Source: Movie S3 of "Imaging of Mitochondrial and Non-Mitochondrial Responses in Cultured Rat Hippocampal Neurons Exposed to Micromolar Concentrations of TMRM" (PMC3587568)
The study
The authors bathe cultured rat hippocampal neurons, grown on a bed of glial cells for 12 to 30 days, in the dye TMRM and follow its fluorescence by live imaging. TMRM is a cationic, membrane-permeable dye normally used to stain mitochondria; here it is used at micromolar concentrations, higher than usual for cultured cells.

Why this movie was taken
According to the text, it was recorded between two fluorescence lifetime measurements of a cluster of neurons, to follow dye brightness over time in the same cells. The caption instead links it to a figure with simultaneous calcium imaging (Fluo-3), so the exact experiment is unsure; only one colour channel is visible. Two-photon time-lapse, single panel, at room temperature; the orange-yellow scale appears to be a display colour for TMRM intensity (brighter means more signal). The exact dose for this movie is not stated (2.5 µM in most experiments). The printed clock runs from 0.0 to 13.9 min. The scale bar is labelled 20 cm, evidently meant as 20 µm.

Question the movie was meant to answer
Does TMRM fluorescence change over about 14 min in individual neurons, where in the cell, and how do neighbouring cells compare?

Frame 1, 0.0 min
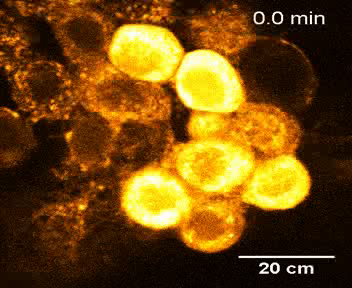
This is a cluster of hippocampal neuron cell bodies, each with a nucleus surrounded by mitochondria-rich cytoplasm. TMRM, a permeable cation, follows voltage in two steps: the negative plasma membrane draws it into the cytosol, and the still more negative mitochondrial matrix, polarised by respiratory proton pumping, concentrates it much further. Above a certain load, matrix dye is known to self-quench (PMC4244163), so at micromolar doses brightness need not track mitochondrial potential: mitochondria that depolarise can release dye and brighten the cytosol and nucleus. The movie asks whether each neuron's dye distribution holds steady or shifts over 14 min.

The neurons already differ sharply. Five large somata and a small central one are intensely bright. Signal fills their cytoplasm, and in most of them the nuclear region is nearly as strong, so much dye probably lies outside mitochondria, though out-of-focus light and display saturation may add to this. Several neighbours stay dim, with granular, probably mitochondrial signal around darker nuclei. The soma at the lower edge of the cluster and the granular one below the large empty cell are intermediate. That large, rounded cell is nearly empty except for a thin rim, perhaps swollen and unable to retain dye. The bright cells could have released mitochondrial dye or simply have loaded more; one frame cannot decide.

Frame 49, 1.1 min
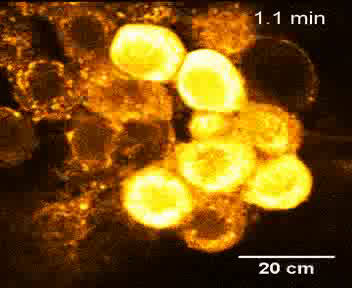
The bright and dim neurons keep their separate dye states, but the intermediate cells drift in opposite directions. The lower-left bright soma brightens early and its nuclear region stays raised. The granular soma below the empty cell brightens more gradually, with its mitochondrial texture still visible, and so does the dim neuron beneath the upper-centre bright soma. The central bright soma rises in cytoplasm and nucleus by 0.2–0.4 min, then its nucleus partly darkens again, too brief to call a lasting redistribution.

Nuclei have no mitochondria, so nuclear signal probably reports mainly free dye in the cytosol. The gains could be continued uptake across a polarised plasma membrane, or dye leaving quenched mitochondria. Scan-to-scan flicker and coarse compression limit that choice.

The lower-edge soma loses TMRM instead. Its nuclear signal falls by about a third between 0.6 and 1.1 min and its rim dims less, so free dye is leaving the cytosol, either back into mitochondria or out of the cell. The rounded cell stays empty, so dye handling still differs from cell to cell, and no dim neuron has switched to the bright state.

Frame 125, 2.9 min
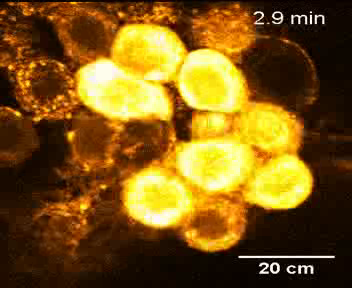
One dim neuron, tucked beneath the upper-centre bright soma, now switches to the bright state on its own. Its TMRM signal continues its slow rise to about 2.0 min, then the whole soma climbs steeply and reaches a near-saturated display level by 2.9 min. Mitochondrial grains blur into a diffuse glow, and the nuclear region brightens along with the cytoplasm rather than after it, so free dye rises throughout the cell.

Loss of grains with a rising nuclear signal fits mitochondria depolarising and releasing quenched dye into the cytosol, where it fluoresces more strongly. Extra uptake through the plasma membrane could contribute or even suffice, if cytosolic glare simply hides the grains. The trigger is unknown; calcium overload or light-induced mitochondrial damage are guesses.

The small central soma fades unevenly over the same minutes, and the lower-edge soma reaches its dimmest before starting back up. The adjacent neuron keeps its sharp granular ring and dark nucleus, and the two dim cells below stay dim, which argues against a focus, laser or bath change. The already bright neurons may have passed through a similar switch earlier.

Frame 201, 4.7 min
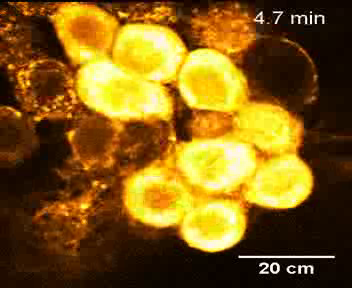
Two more neurons abruptly switch to the bright state, at almost the same time but at opposite ends of the cluster. The lower-edge soma, until now granular with a dark nucleus, and the dim neuron at the upper left both lift from about 3.2–3.3 min, pass halfway near 3.6 min and level off by about 4.1 min. In each, cytoplasm and nucleus rise together to within about 0.1 min, although the upper-left nucleus ends distinctly darker than its cytoplasm. A rise this even fits released or newly entered TMRM mixing quickly through the soma, and its order cannot tell mitochondrial release from uptake across the plasma membrane. Direct cell-to-cell spread is unlikely because neurons between them, and the granular neuron beside the newly bright ones, do not follow.

Other cells lose dye meanwhile. The lower-left soma, bright from the start, begins to darken in its nucleus from about 4.0 min, with brief rebounds, and the neuron beside the empty cell dims slowly. The neuron that switched first loses its near-saturated patch, and the small soma in the cluster's centre fades clearly. Their free dye is probably leaking out across the plasma membrane or returning to mitochondria; bleaching could contribute.

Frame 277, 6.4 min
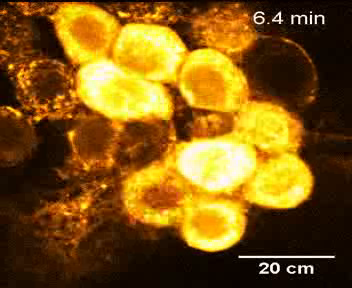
The cluster moves into a mixed phase in which several bright neurons lose TMRM from cytosol and nucleus together. The lower-left soma changes most. Its nucleus darkens in net terms from 4.7 to 6.4 min through several brief rebounds, the clearest near 5.5 min, and its even cytoplasm gives way to a dimmer, granular ring. The neuron beside the empty cell continues a slow, steady decline in both nucleus and cytoplasm. The lower-edge soma, which flared near 3.6 min, also dims modestly.

These declines could be free dye draining across the plasma membrane, as would follow if that membrane depolarised, or dye returning to a quenched mitochondrial matrix. The returning grains could be mitochondria that repolarise and retake dye, or dye-retaining mitochondria unmasked as the glare fades.

The central neuron instead brightens briefly toward saturation around 6.3–6.5 min, nuclear region included. It has flickered to similar levels before, so this is probably one of its recurrent short swings rather than a new lasting state. Its rise under the same scanning argues against bleaching alone. No dim neuron switches, and the neuron that switched first remains bright, so decay is also timed cell by cell.

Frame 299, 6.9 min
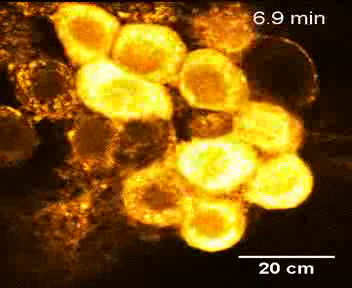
The central neuron's brief peak ends: it leaves saturation just after 6.5 min and its nuclear region separates again from a brighter cytoplasmic rim. The drop returns it to its earlier level, so it looks like one of this cell's short swings in free dye, not the start of a long loss. The upper-centre neuron, bright from the start, shows a modest loss in nucleus and cytoplasm together, clearest by about 6.7 min. That pattern suggests falling free cytosolic dye, through efflux or renewed mitochondrial uptake.

The bright neuron touching the central one on its outer side moves the opposite way. Its signal steps up within about 0.1 min, near 6.6–6.7 min, and then holds, perhaps through a further mitochondrial release or a fast gain in uptake. A signal from its neighbour is conceivable, but other cells touching the central neuron do not follow. The lower-left soma keeps its granular ring and dark nucleus, the neuron beside the empty cell stays at its reduced level, and no dim neuron switches.

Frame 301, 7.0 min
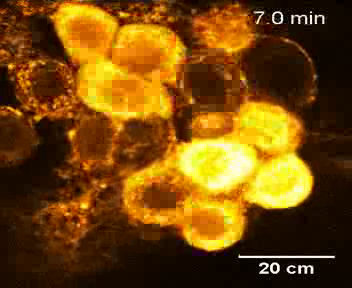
The bright neuron beside the empty cell appears to lose most of its TMRM between one frame and the next, leaving a dark nucleus in a faint rim with bright specks. The speed cannot be taken at face value. Dim neurons that had been almost steady all step down by about 6–7% at the same moment, and the jump falls exactly halfway through the recording, so two imaging runs were probably joined here with an unrecorded pause that the clock does not show. This cell had been losing dye from nucleus and cytoplasm for about four minutes, so it may simply have finished draining during the pause. The specks are probably mitochondria that kept or retook dye, which makes rupture unnecessary as an explanation.

The neuron that switched first loses about a quarter of its signal, and its nuclear region now separates from brighter cytoplasm, consistent with falling free dye. The upper-left, upper-centre, lower-left and lower-edge somata also step down. The small soma below the emptied cell is slightly brighter, within its usual flicker. The central neuron and its outer neighbour are unchanged, which argues against a field-wide laser or focus change large enough to explain the emptied cell.

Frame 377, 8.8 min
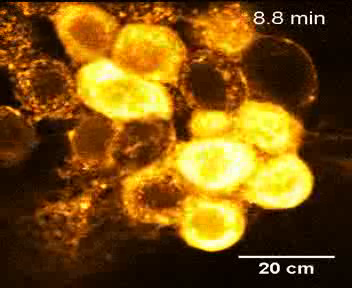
Several neurons brighten again, showing that a cell can regain TMRM signal after losing it. The lower-edge soma recovers from its step down by about 7.5 min, nucleus included. The neuron that switched first climbs unevenly to a peak near 8.4 min and then eases. The small central soma, dim since about 4 min, rises from about 7.9 min into an even glow. The upper-centre neuron keeps losing dye until about 7.9 min and then turns upward at 8.1 min. Repeated mitochondrial depolarisation and dye release could explain these gains, as could fresh uptake across a repolarised plasma membrane. Either way, bleaching has not irreversibly exhausted their dye.

The emptied neuron has a clear granular ring around a sharply dark nucleus. These grains are probably mitochondria that kept or retook dye, so they still hold potential.

The upper-left soma fades after about 8.0 min, while the lower-left one keeps its granular ring and the dim neurons stay dim, so the rebound is specific to certain cells.

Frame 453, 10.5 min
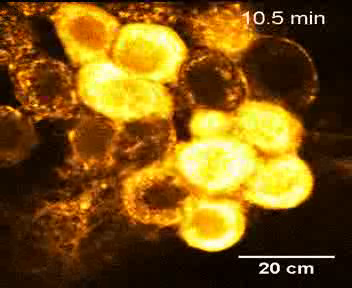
The lower-edge neuron partly loses and regains its free TMRM within about a minute and a half. Its nuclear signal falls by about a third from 8.7 to 9.3 min, inside a patchier rim, then recovers by about 10.1 min, nucleus and cytoplasm together. It never returns to the dim, granular state it had near 2 min, so this is a partial dip within the bright state. Mitochondria repolarising, drawing dye back into a quenched matrix and releasing it again could do this. Swings in plasma-membrane voltage could also move dye; because such dyes diffuse slowly across that membrane (PMC4942067), they might be expected to act more slowly, but the dip alone does not decide.

The upper-centre neuron continues its uneven recovery, with its nucleus still below its bright rim, and the small central soma keeps brightening. The central neuron swings up toward saturation, nucleus included, around 9.3–9.9 min, then eases slightly. The upper-left soma's fade has reversed modestly, so it was not permanent.

The dim neurons and the emptied one keep granular mitochondria around dark nuclei, so these changes remain cell-specific. What drives them is unknown.

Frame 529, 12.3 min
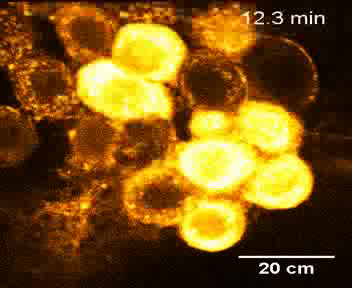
The upper-left soma drains its free TMRM and returns to the dim state, so its partial recovery by 10.5 min did not last. It declines gradually through 11.7 min, cytoplasm and nucleus together, then further by 12.3 min, leaving a coarse granular ring around a dark nucleus. Those grains are probably mitochondria that still hold potential. Repolarised mitochondria may have pulled dye back into a quenched matrix, or the dye may have leaked out across the plasma membrane, which the slow fall would suit.

Its neighbours go the other way. The neuron that switched first climbs again to near saturation, and the upper-centre one dips, its nucleus darkening from 11.1 min, then rebounds sharply near 12.1 min, nucleus included. The lower-edge neuron dips once more, lowest near 11.5–11.6 min, about 2.2 min after its previous trough, and recovers by about 12.0 min. Such a repeat shows that the change is reversible, but by itself does not separate mitochondrial re-uptake from plasma-membrane flux. Opposite changes in touching cells argue against bleaching or focus drift. The dim neurons still do not switch.

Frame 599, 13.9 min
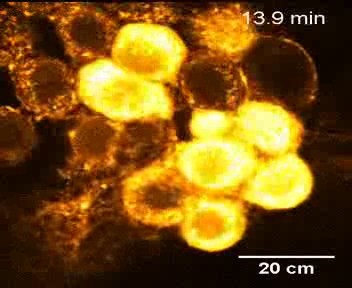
The bright neurons are still changing out of step as the recording ends. The lower-edge neuron loses TMRM modestly from about 12.8 min, in nucleus and cytoplasm together. The upper-centre one dips near 13.1 min and then largely recovers. Their rims still look bright on a nearly saturated display, so these frames do not show whether the lost dye goes back into mitochondria or out of the cell.

The small central soma climbs to near saturation by about 12.8–13.0 min and then eases a little, while the neuron below the large empty cell keeps its slow rise. The central neuron goes on flickering and ends below its usual level. The lower-left soma, granular until now, regains some diffuse signal: its nuclear region lifts near 12.5–12.9 min, partly falls back and rises slightly at the end, so a drained cell can begin to refill. The upper-left soma keeps its granular ring and dark nucleus, and the left-hand dim neurons never switch.

Over 14 min, then, each neuron's dye shifts on its own schedule, often reversibly. Recurrent mitochondrial depolarisation with dequenching could cause this, but TMRM alone cannot separate it from plasma-membrane voltage changes or reveal the trigger.

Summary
Neurons load TMRM through two voltages: the negative plasma membrane draws it into the cytosol, and polarised mitochondria concentrate it further. Above a certain load, matrix dye self-quenches (PMC4244163), so mitochondrial depolarisation can brighten the cytosol and nucleus.

At 0.0 min, five large somata and a small central one were bright; others were intermediate, granular with dark nuclei, or almost empty. One dim neuron lost its visible grains and flared at 2.0–2.9 min; the upper-left and lower-edge somata followed at 3.2–4.1 min. The lower-left soma faded to a granular ring from about 4.0 to 6.4 min. The neuron beside the empty cell faded slowly over the same period and was granular and dim after 7.0 min, across what is probably an unrecorded pause. Other cells faded and rebounded, the lower-edge neuron twice after that pause, while the upper-left soma was dim again by 12.3 min. At 13.9 min, neighbours still differed.

Mitochondrial release and re-uptake of quenched dye could explain these changes, and so could dye flux driven by plasma-membrane voltage. Two neurons stayed bright for about 7 and 11 min, so a single release that leaks away is not the whole story unless leakage is slow or dye is resupplied. The trigger is unknown.

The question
Yes: TMRM fluorescence changes strongly in individual neurons, often reversibly, with cytoplasm and nucleus changing together. Bright states are diffuse; dim states show granular, probably mitochondrial signal around a dark nucleus. Neighbours are not synchronised: the upper-left soma is dim at 0.0, bright at 4.7–10.5 and dim at 13.9 min, while the small central soma dims by 4.7 and is bright at 10.5 and 13.9 min. The granular soma below the empty cell brightens slowly almost throughout, and several dim cells never switch.

The movie answers this clearly but qualitatively, because saturation and compression hide amounts. It does not settle the mechanism: dequenching, uptake and efflux remain unseparated, and no calcium channel is visible.

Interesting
1. The lower-edge neuron flares near 3.6 min and dips near 9.3 and 11.5 min, recovering each time. In the study's Movie S2, three neurons also flare repeatedly for about 30 min, some flares starting at one end of the soma. This could be a mitochondrial or plasma-membrane oscillation, or phototoxic stress; in muscle cells, light on TMRM itself induces reversible mitochondrial depolarisation (PMC4244163). The recurrence is fairly sure, the cause is not. Vary laser dose and frame interval, and record membrane voltage by patch clamp.

2. The neuron that was dim after 7.0 min keeps granular mitochondria. It may have retained mitochondrial potential while losing cytosolic dye, or pulled dye back into a quenched matrix. The grains are clear; the speed is not, because even steady dim cells step at the same frame, exactly halfway through, and the cell had already been fading for minutes. Gap-free imaging with an impermeant viability dye, then FCCP, would test membrane integrity and remaining potential.

3. Strong switching occurs in one group of touching somata, while several cells beside it stay dim. They could differ in cell type, dye export, excitability or simply time: in Movie S1, somata that had held only granular signal for tens of minutes flood with dye one after another after about an hour. This is a guess from few fields. Image for longer, stain afterwards for neuronal and glial markers, and block multidrug transporters or spiking.

